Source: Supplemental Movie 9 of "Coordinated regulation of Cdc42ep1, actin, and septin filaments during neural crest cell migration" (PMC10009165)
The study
The authors use cranial neural crest tissue from Xenopus laevis embryos, dissected at stages 13–15 and cultured on fibronectin-coated dishes, to ask what septin filaments and the Cdc42 effector protein Cdc42ep1 do in cell migration.

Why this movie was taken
It is one of a set of four on actin during migration: control, Septin7 knockdown, Cdc42ep1 knockdown, and partial knockdown of both. Here embryos received 10 ng of Cdc42ep1 morpholino, which blocks translation of Cdc42ep1. Single panel, greyscale; brightness shows actin filaments, most likely through GFP-Utrophin, the live actin marker used in the paper, though this caption does not name it. Live spinning disc confocal imaging, one frame every 2 min for 1 h; clock printed at top right. Scale bar 20 µm.

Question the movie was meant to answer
In a neural crest cell with reduced Cdc42ep1, how are actin filaments arranged over time, what does the cell edge do, and how does the cell move?

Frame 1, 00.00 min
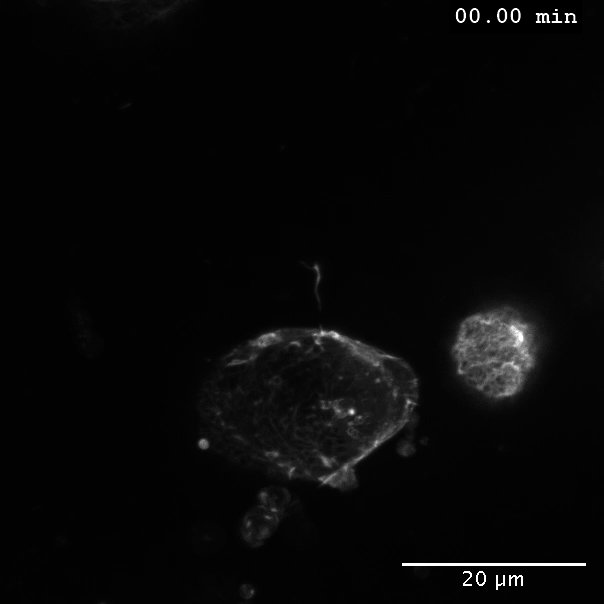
A cranial neural crest cell migrates by coupling actin assembly at its front to adhesion and contraction behind. Branched actin normally pushes out lamellipodia, parallel bundles form filopodia, and myosin-loaded bundles and cortex pull on fibronectin adhesions to shape the cell and bring up its rear. Cdc42 helps set where protrusions form. Its effector Cdc42ep1 binds septins in other cells, and septins can crosslink and curve actin bundles, so the experiment asks what happens to the actin network and cell movement when Cdc42ep1 is reduced.

At the start, the spread cell, roughly 24 by 17 µm, has no clear front: its outline is smooth and no broad lamellipodium is visible. F-actin is concentrated in patches and bundles along the margin, including a straight, probably tensed bundle with a small bulge outside it, possibly a bleb. The interior holds a faint, curving mesh and a cluster of bright puncta and small rings, perhaps actin around vesicles. One thin actin process, about 7 µm long and kinked at its tip, lies beyond the edge; its dim base may leave the focal plane. It could be a filopodium or a retraction fibre, and only its later behaviour can tell. The small round body nearby has a dense cortical mesh, suggesting a poorly spread cell or a large cell fragment.

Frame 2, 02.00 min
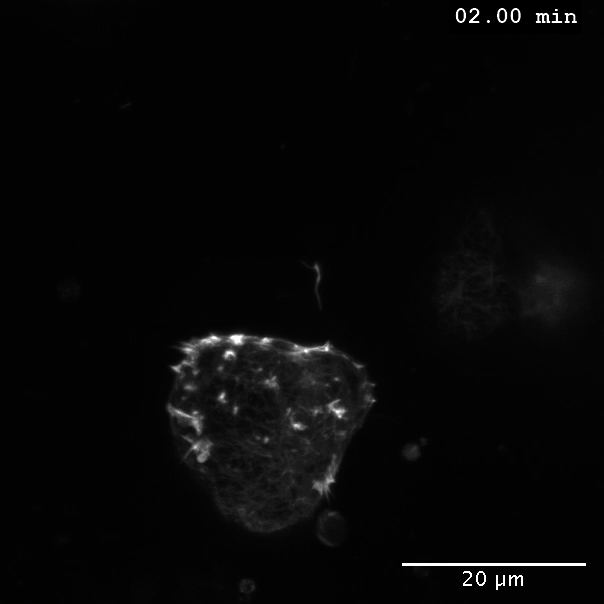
The cell has rebuilt its actin and changed shape within one interval. It pulled in its blunt tip by about 4-5 µm, widened on the opposite side by 3-4 µm, and pushed out a broad, smooth lobe about 5 µm beyond its former lower margin, near the earlier small bulge. The straight marginal bundle is gone, leaving a short, spiky actin cluster beside the lobe.

The lobe carries a faint, fine mesh without a bright leading band. It may be a large bleb, driven out by internal pressure after the bundle gave way and already re-lined with cortex, though fast spreading is also possible. Elsewhere, F-actin has gathered into short spikes and bright clumps, perhaps at adhesions or sites of contraction.

The thin process has not moved although the margin beneath it withdrew about 2 µm, which favours a substrate-stuck retraction fibre over an active filopodium. The neighbouring round body has shifted or left focus.

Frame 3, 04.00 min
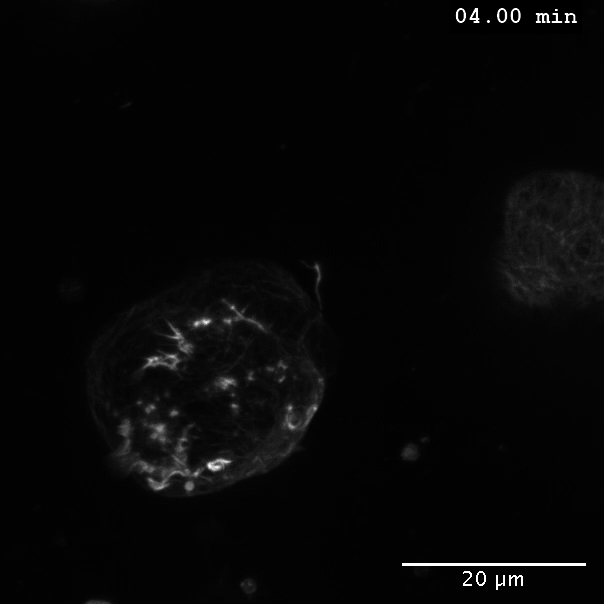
The cell has reversed the direction of its expansion: the earlier lobe is withdrawn, and the opposite and adjacent sides push out by roughly 8-9 µm. The whole cell shifts about 8 µm while nearby stationary bodies hold still, so this is real displacement, unusually fast for steady crawling.

The new territory is a broad, smooth rim with only faint actin arcs and no dense leading band. Just inside it, broken, spiky bundles lie near the previous bright margin. This resembles a bleb bursting past the old cortex, which remains as a scar while new cortex forms, although a thin, rapidly spread sheet could look similar. On the withdrawing side, wavy bundles and a bright loop suggest actin buckling as that side contracts. The lobe's short life favours a bleb over a stable front.

The thin process still has not moved; the cell's edge has now reached its base, consistent with an anchored fibre. Without the control, none of this can be pinned on reduced Cdc42ep1.

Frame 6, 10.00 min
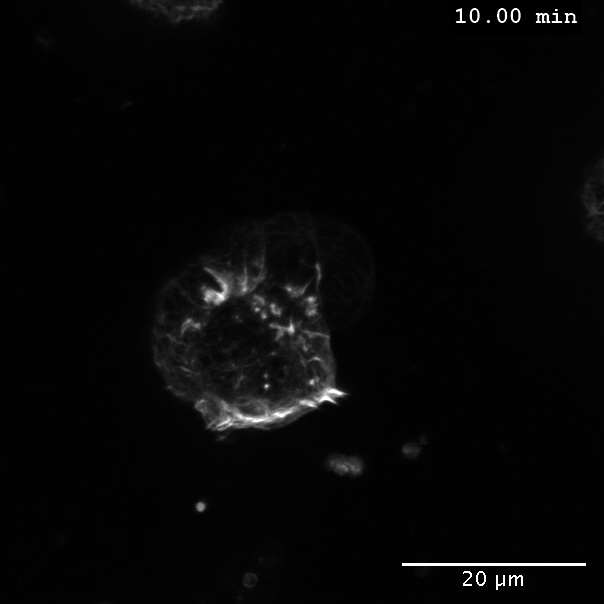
The cell is now polarised, moving by contracting on one side while ballooning out on the other. Its rear first put out short, stout actin spikes a few µm beyond the old margin, then withdrew by about 6-7 µm within one interval as the bright cell body compacted to roughly 18 µm across, with actin lining its margin. A very faint, actin-poor lobe remained ahead of the compacted body, and overlapping lobes then spread there. Net displacement is about 8 µm in 6 min.

The lower rear now carries a dense, spiky actin band, probably contractile and anchored at its ends, although myosin is not labelled. The front lobes are round, overlapping and only faintly meshed, with bright clumps left along the old margin. That strengthens the bleb reading: rear contraction may raise pressure and push membrane out where cortex is weak. Because the front stayed expanded while the rear drew in, the two were not simply taking turns.

The thin process stays fixed as the cell advances over it, further supporting an anchored fibre.

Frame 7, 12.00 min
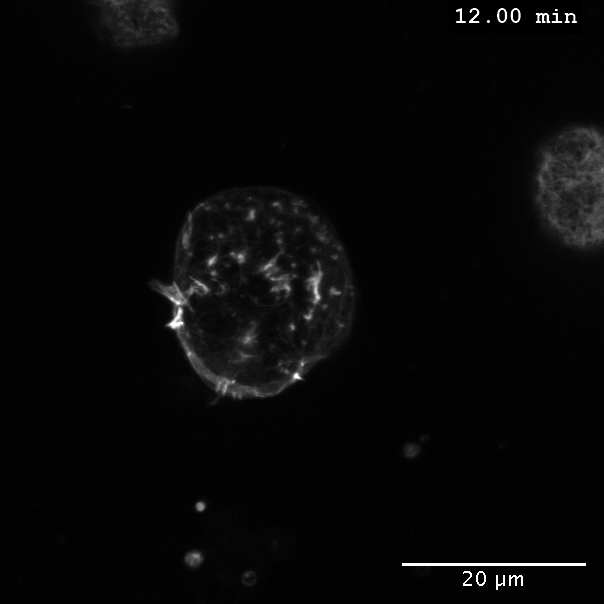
The cell has drawn up its rear and merged its separate front lobes into one smooth dome, moving about 3 µm further in the same direction. The rear margin advanced by 3-4 µm and the front by about 3 µm, so contraction and expansion remain roughly matched and the cell is rounder, about 19 by 23 µm.

The dense rear band has thinned into a smooth crescent with short cross-ridges, probably because its bundles shortened, relaxed or lost their anchors. On one flank, a bright spiky tuft projects where the margin withdrew by about 2 µm, suggesting attachments that still resist retraction.

The former lobe region now holds many small actin puncta and a thin, continuous rim. This fits new cortex assembling under bleb membrane, although the puncta could also be adhesions or endocytic sites, and a change in focal plane may add to their number. No dense lamellipodial band or filopodial array is visible at the front.

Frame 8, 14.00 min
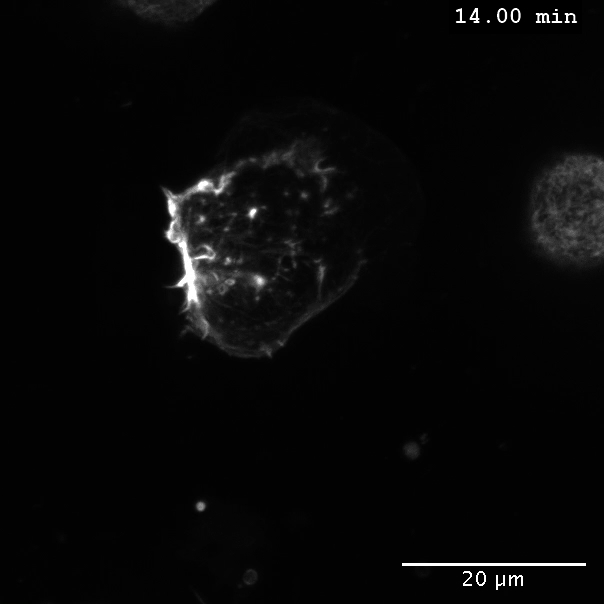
The cell has thrown out another large, actin-poor lobe ahead of its old front while gathering dense F-actin along one flank. The lobe's faint smooth rim lies about 8-9 µm beyond the earlier dome, while the rear margin advanced 4-5 µm.

At the lobe's base, a ragged actin band remains 2-3 µm ahead of the former edge. The old cortex was probably carried forward slightly before membrane and cytoplasm burst past it. This repeats the 4-min pattern and supports bleb-driven advance, although a thin, weakly labelled sheet is still possible.

The flank's spiky tuft has given way to a nearly straight, spiky actin cable about 15 µm long, while the rear crescent has dimmed. Contraction has probably shifted to this flank, helping direct the new lobe away from it; its spikes may be adhesions under pull. Small actin rings inside could surround vesicles. Actin is thus being redistributed around the cell within minutes, rather than held in one stable rear.

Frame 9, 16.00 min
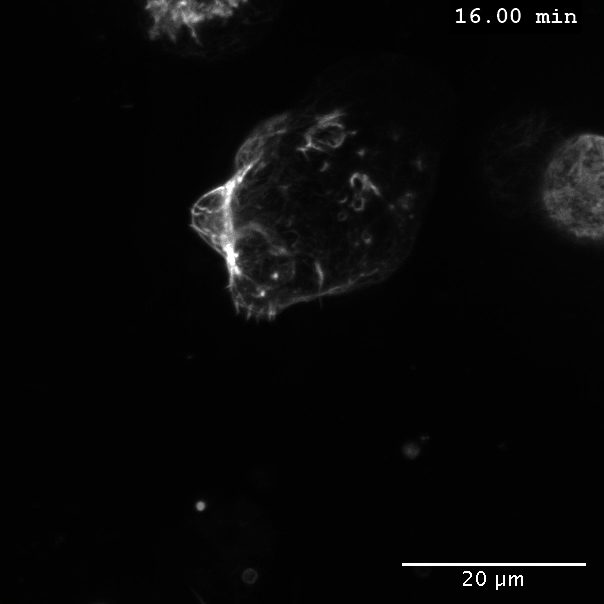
The cell is still hauling its rear forward as its front lobe expands. The flank's actin cable has moved inward by about 4-6 µm and the lower margin by about 4 µm, while the very faint front rim has advanced about 4-5 µm farther.

The cable now crosses the base of a small, straight-sided cone of cortex about 4 µm long. Because the cone's tip lies inside the former margin, it is probably tethered tail left behind by the contracting cable, though a bleb behind it is possible. Short parallel spikes along the lower rear resemble retraction fibres. A short actin bundle near that margin stayed put while the edge passed its lower end. It lies exactly where the thin process stood outside the cell at the start, so the cell has probably crept over that fixed fibre and is now uncovering it from the other side.

The ragged band at the lobe's base has given way to scattered loops, and a fine mesh lines one side of the lobe. This fits dismantling of old cortex and assembly of new, although membrane would need its own marker.

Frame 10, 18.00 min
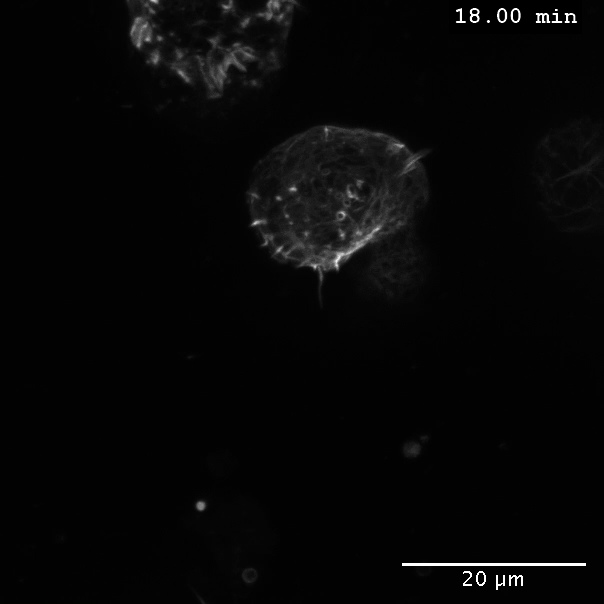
The cell has collapsed its large front lobe and released its tail, compacting to about 20 by 16 µm. Its former front withdrew by roughly 7-8 µm on the upper side, although part of that faint lobe may have left the focal plane. The lower rear margin rose about 5 µm, and the cone and its cable are gone, as expected if the tethered tail let go.

F-actin is now spread as a fine mesh under a continuous margin, so cortex has probably re-formed around most of the cell. Short spikes line the old rear. A new bright bundle runs along the lower flank with a faintly meshed lobe beyond it, about 5-6 µm deep, perhaps another bleb escaping beside contracting actin, or out-of-focus cell body.

The fixed fibre now lies outside the retracted edge again, 4-5 µm of it exposed in its original place. It was there before the cell arrived, so it was not spun out by this retraction; substrate anchorage is strongly supported. An upper-flank bundle also crosses the margin, either a retraction fibre or a filopodium.

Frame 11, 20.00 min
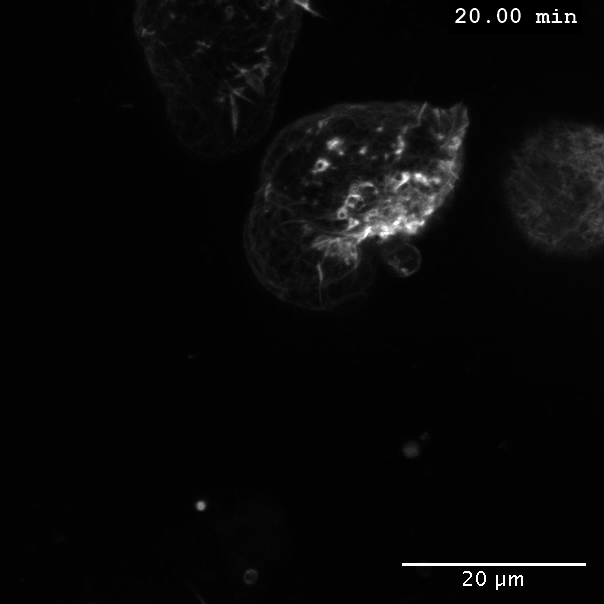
The cell has given up its compact shape and is expanding at both ends while contracting between them, so it is now about 30 µm long. A smooth, faintly meshed lobe has swelled 4-5 µm beyond the old rear, and the opposite end has advanced roughly 7 µm. The rear spikes are largely gone, suggesting that the cortex re-formed by 18 min was too weak, or too poorly anchored, to hold against internal pressure.

F-actin has massed into a dense, clumpy zone along the lower flank. Bundles from it run into the cleft at the lobe's base, probably constricting there. Beside it, a round protrusion about 4 µm wide with a thin actin rim is the clearest bleb so far. The advancing end differs: it is angular, with short radial bundles, as if held by adhesions.

The stationary fibre is now covered by the lobe, consistent with substrate anchorage. A neighbouring cell has also extended a smooth, actin-poor lobe, so this behaviour is not confined to one cell.

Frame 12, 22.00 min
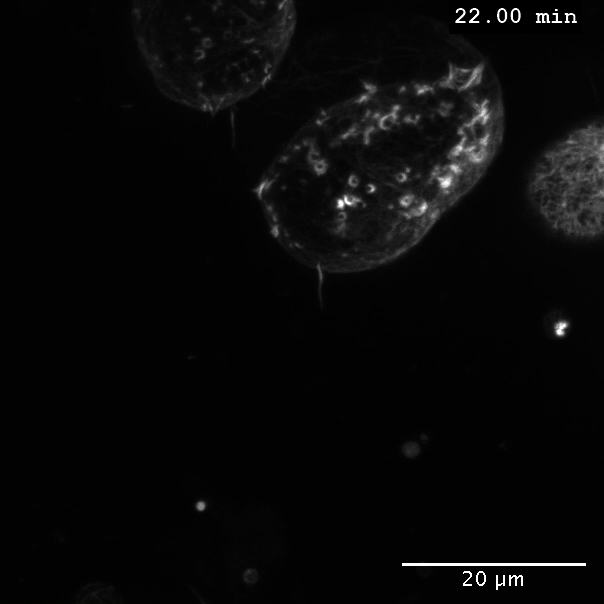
The cell has switched direction again, withdrawing its rear lobe by about 4 µm while a very faint lobe balloons roughly 8-9 µm past its upper margin. A ragged row of actin clumps marks the probable old cortex at the new lobe's base, the same pattern as at 4 and 14 min, which favours repeated blebbing over a persistent lamellipodium.

The small round bleb and the constricted cleft are gone. A smooth margin with fine mesh replaces them, so the bleb was probably reabsorbed or merged into the flank. The dense flank actin has broken into clumps and rings about 1 µm wide, perhaps disassembling contractile cortex or actin around vesicles.

The angular corner now appears as a polygonal actin frame shifted about 4-5 µm forward, so my suggestion that adhesions held it looks weaker. The rear fibre is exposed again, unmoved. The neighbouring cell withdrew its lobe by about 5 µm and left a fibre where an internal bundle had been. That one may be a true retraction fibre, whereas this cell's fibre was in place before the cell first covered it.

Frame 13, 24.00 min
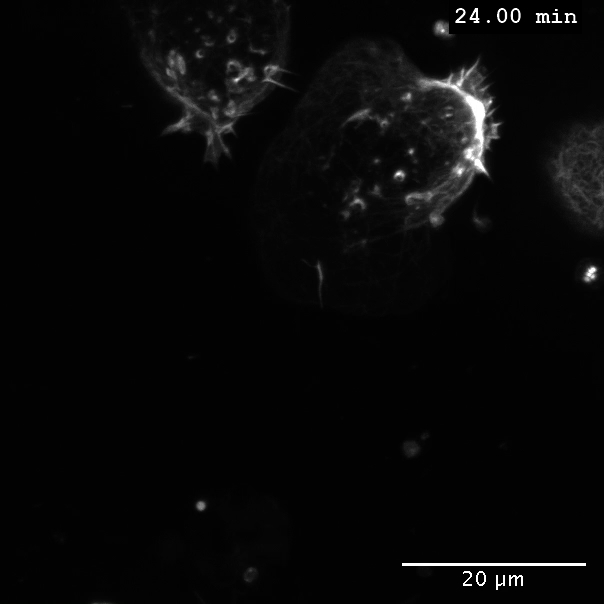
The cell has concentrated contractile-looking actin on one side while swelling on the other. The scattered flank clumps have given way to a dense, continuous F-actin crescent about 12-15 µm long. Its margin withdrew by 2-3 µm on the outer flank and 4-5 µm at the upper corner. Spikes 2-3 µm long fan from it, lying mostly within the former footprint, so they are probably retraction fibres held by adhesions rather than new filopodia.

Some spikes occupy the former polygonal frame's position, making my earlier adhesion interpretation plausible again. The upper lobe has narrowed and drawn back slightly, while a very faint lobe has expanded 4-5 µm over the unmoved rear fibre. Crescent contraction may have pushed cytoplasm into weakly lined cortex there, although neither pressure nor myosin is measured.

The neighbour now shows a similar spiky edge beyond its previous tip. It may have spread and partly withdrawn between frames, or actively extended spikes.

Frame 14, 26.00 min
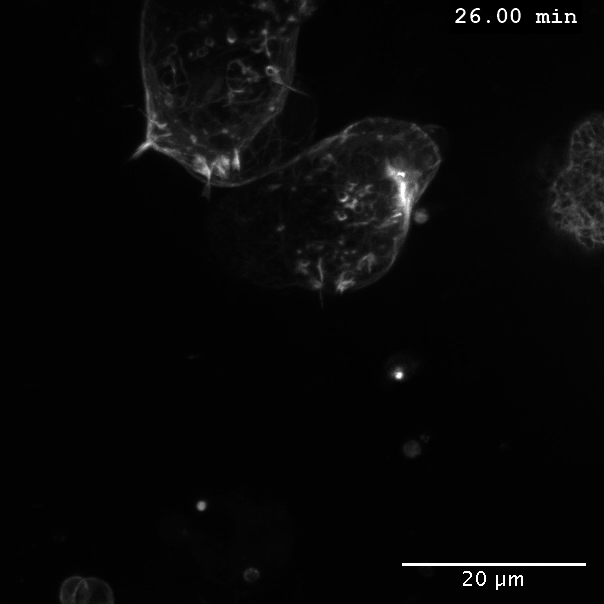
The cell has collapsed its upper lobe and let go of its spiky flank while pushing toward its neighbour. The upper margin withdrew about 8-9 µm and the former crescent flank about 5 µm. The spikes vanished without leaving visible fibres, so their attachments probably released. The dense crescent is now a shorter F-actin band roughly 10 µm further in, consistent with contraction, although disassembly and rebuilding would look the same. It sits at an indented flank, with a thinly meshed lobe behind it that may be a new bleb or trailing cell body.

The faint opposite edge has advanced about 5 µm, bringing the two cells into apparent contact along one smooth actin line. Overlap is possible, and no junction marker is present. The neighbour has broadened, gathered bright actin clumps near that contact and put out a faint lobe beside it. Neural crest cells often repel on contact, so later frames will be informative.

The lower lobe retreated about 3 µm past the unmoved fibre, leaving new actin tufts at its margin, perhaps adhesions.

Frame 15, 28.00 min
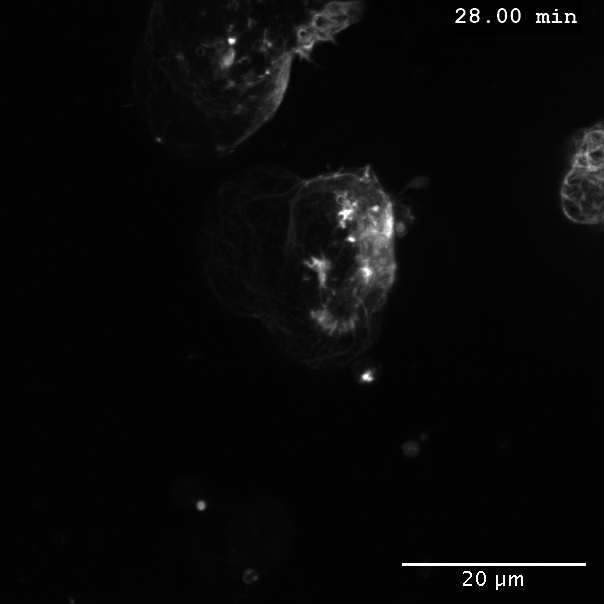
The cell has parted from its neighbour and now advances on the opposite side. Its upper margin withdrew about 5 µm and the neighbour's tip about 3 µm, opening a gap with no visible actin bridge, so any adhesion was brief or weak. That fits contact repulsion, but both cells reverse every few minutes anyway, so one separation cannot prove it.

The upper flank also drew in about 5 µm, packing F-actin into a dense zone along the rear. Short spikes and a thin tether ending in a bulb lie in the vacated footprint, probably retraction remnants. Meanwhile a faint lobe advanced roughly 8 µm past the former lower margin. A fan of radial actin at its base, about 4 µm ahead of the old tufts, may be displaced cortex or new adhesions.

The side lobe present at 26 min now carries a fine mesh, as expected if cortex is assembling there. Dense actin has gathered at the fibre's unmoved inner end, consistent with continued substrate anchorage.

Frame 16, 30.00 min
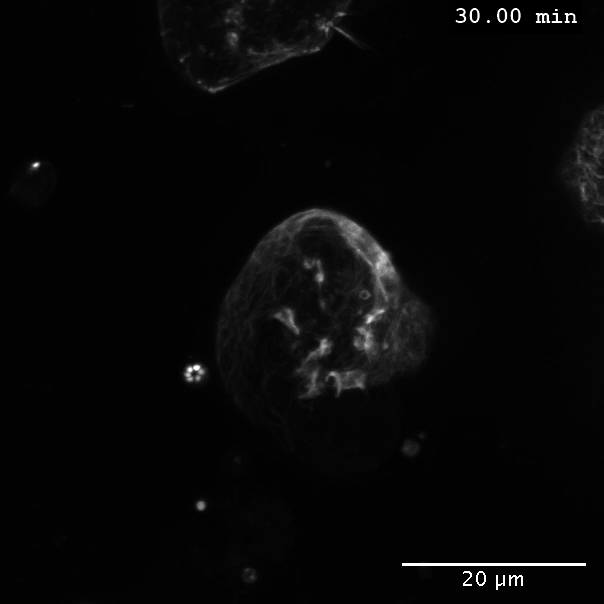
The cell is still driving away from its neighbour, drawing in its rear as a very faint lobe balloons about 11 µm beyond its former leading margin. The neighbour's facing edge also withdrew by about 7 µm and is now lined by a taut-looking actin cable, so the gap has grown to roughly 13 µm. This strengthens the case for contact repulsion, but one pair with frequent reversals cannot settle it.

The rear margin advanced about 4-5 µm, and its dense actin spread into a smooth cap, probably contractile cortex. Its short spikes and bulb-tipped tether are gone, so they have probably detached or been reabsorbed.

At the new lobe's base, the radial fan has given way to torn-looking actin sheets 2-3 µm beyond the old edge. This favours displaced, ruptured cortex over new adhesions and again points to blebbing. A second, finely meshed lobe bulges about 5 µm from the side flank. One central actin clump stayed put as the cell moved. It marks the place of the fixed fibre, now deep inside the cell, so actin seems to gather on that site when the cell covers it.

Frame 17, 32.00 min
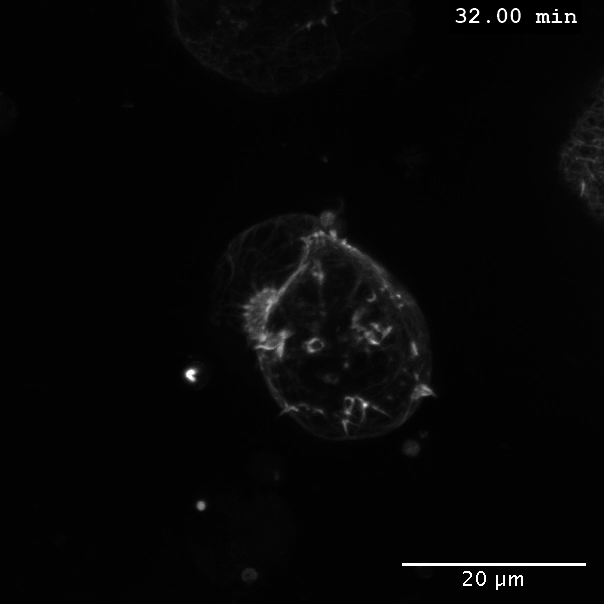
The cell has stopped its advance: its front lobe has drawn back about 3-4 µm and gained a thin, continuous actin rim. Torn actin pieces lie 1-4 µm inside that rim and ahead of the 30-min sheets. This fits a bleb being relined with cortex while fragments of old cortex are carried forward or rebuilt. The side lobe has likewise merged into a smooth, rimmed flank.

Contraction has probably shifted to the opposite flank. A taut F-actin cable now cuts about 5 µm inside the former margin, with a thinly meshed lobe bulging behind it and 2-3 µm past the old outline, probably a bleb escaping beside contracting cortex. At the cable's lower end, a dense patch bears short outward spikes in vacated territory, more likely retraction fibres than filopodia. The rear has narrowed to a beaded tip beside a small round body, perhaps a pinched-off remnant.

The central actin clump remains fixed, supporting anchorage. The neighbour has lost its taut cable and swelled about 3 µm back, so its withdrawal was brief, weakening the contact-repulsion case.

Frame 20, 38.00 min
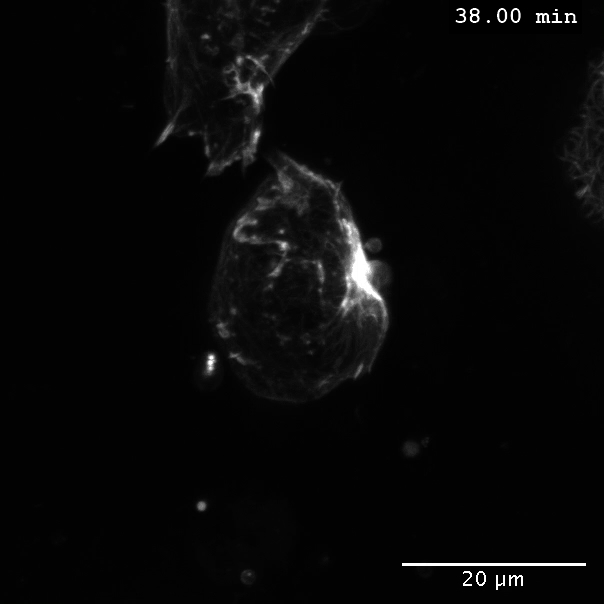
The cell has reversed toward its neighbour, passing through a loosened, spread state before contracting again. First its taut flank cable disappeared and F-actin scattered into short curved pieces and rings while thinly lined lobes swelled, so contractile cortex had probably disassembled or released. A spiky actin rim then formed along the opposite flank as a faint lobe ballooned away from it.

That flank has since drawn in about 6 µm in 2 min, and its actin has condensed into an exceptionally dense knot with bundles fanning into the adjoining lobe, probably a contractile focus. The small round bodies outside it may be blebs or shed fragments. The faint lobe has also retracted by about 5-6 µm while the pointed upper end advanced about 6 µm, so the lasting gain was toward the neighbour, not through the lobe.

The neighbour has extended about 9 µm through a fan of radial actin, now an angular, bundle-tipped front, which looks more adhesion-based than blebbing. The two cells are only 1-2 µm apart again, so the earlier separation caused no lasting repulsion. The bundle at the fixed fibre's site stayed in place through all of this, bright at 36 and 38 min, so the anchored spot outlasted the cortex that contracted around it.

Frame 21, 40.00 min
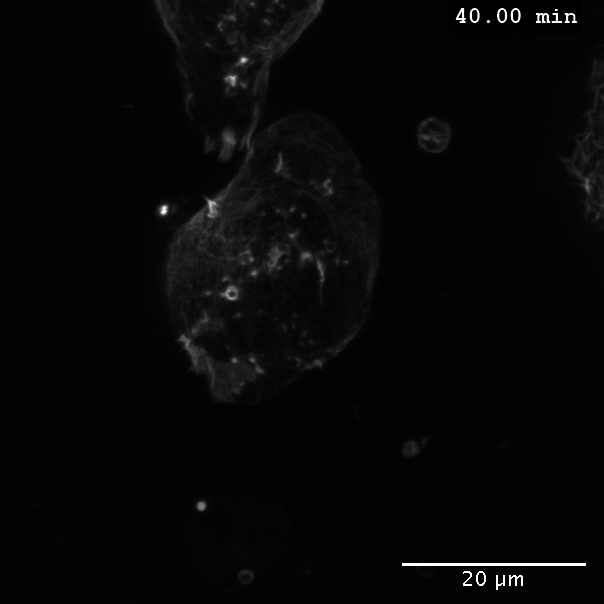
The cell has dissolved its dense contractile focus and re-expanded, so the strong contraction was brief. No bright knot remains at that flank, and a faint, smooth margin bulges up to 3-4 µm beyond the old outline just above it. New lobes extend about 4-5 µm on the opposite flank and 4 µm at the upper end, while the lower flank beneath the former knot draws in by 2-4 µm. Pressure built by the contraction probably vented where cortex was weak. The opposite lobe already carries a fine mesh, and a spiky actin sheet has formed below it, perhaps at adhesions.

Inside, curved actin pieces have broken into puncta and a ring about 1.5 µm wide, possibly around a vesicle. The short bundle at the fixed fibre's site held its place as the margins moved, again as expected of an anchored structure.

The neighbour has withdrawn its angular corner by about 4 µm, leaving isolated actin patches at its tip, yet its flank now appears to touch the cell. Its adhesion-like front was therefore short-lived too.

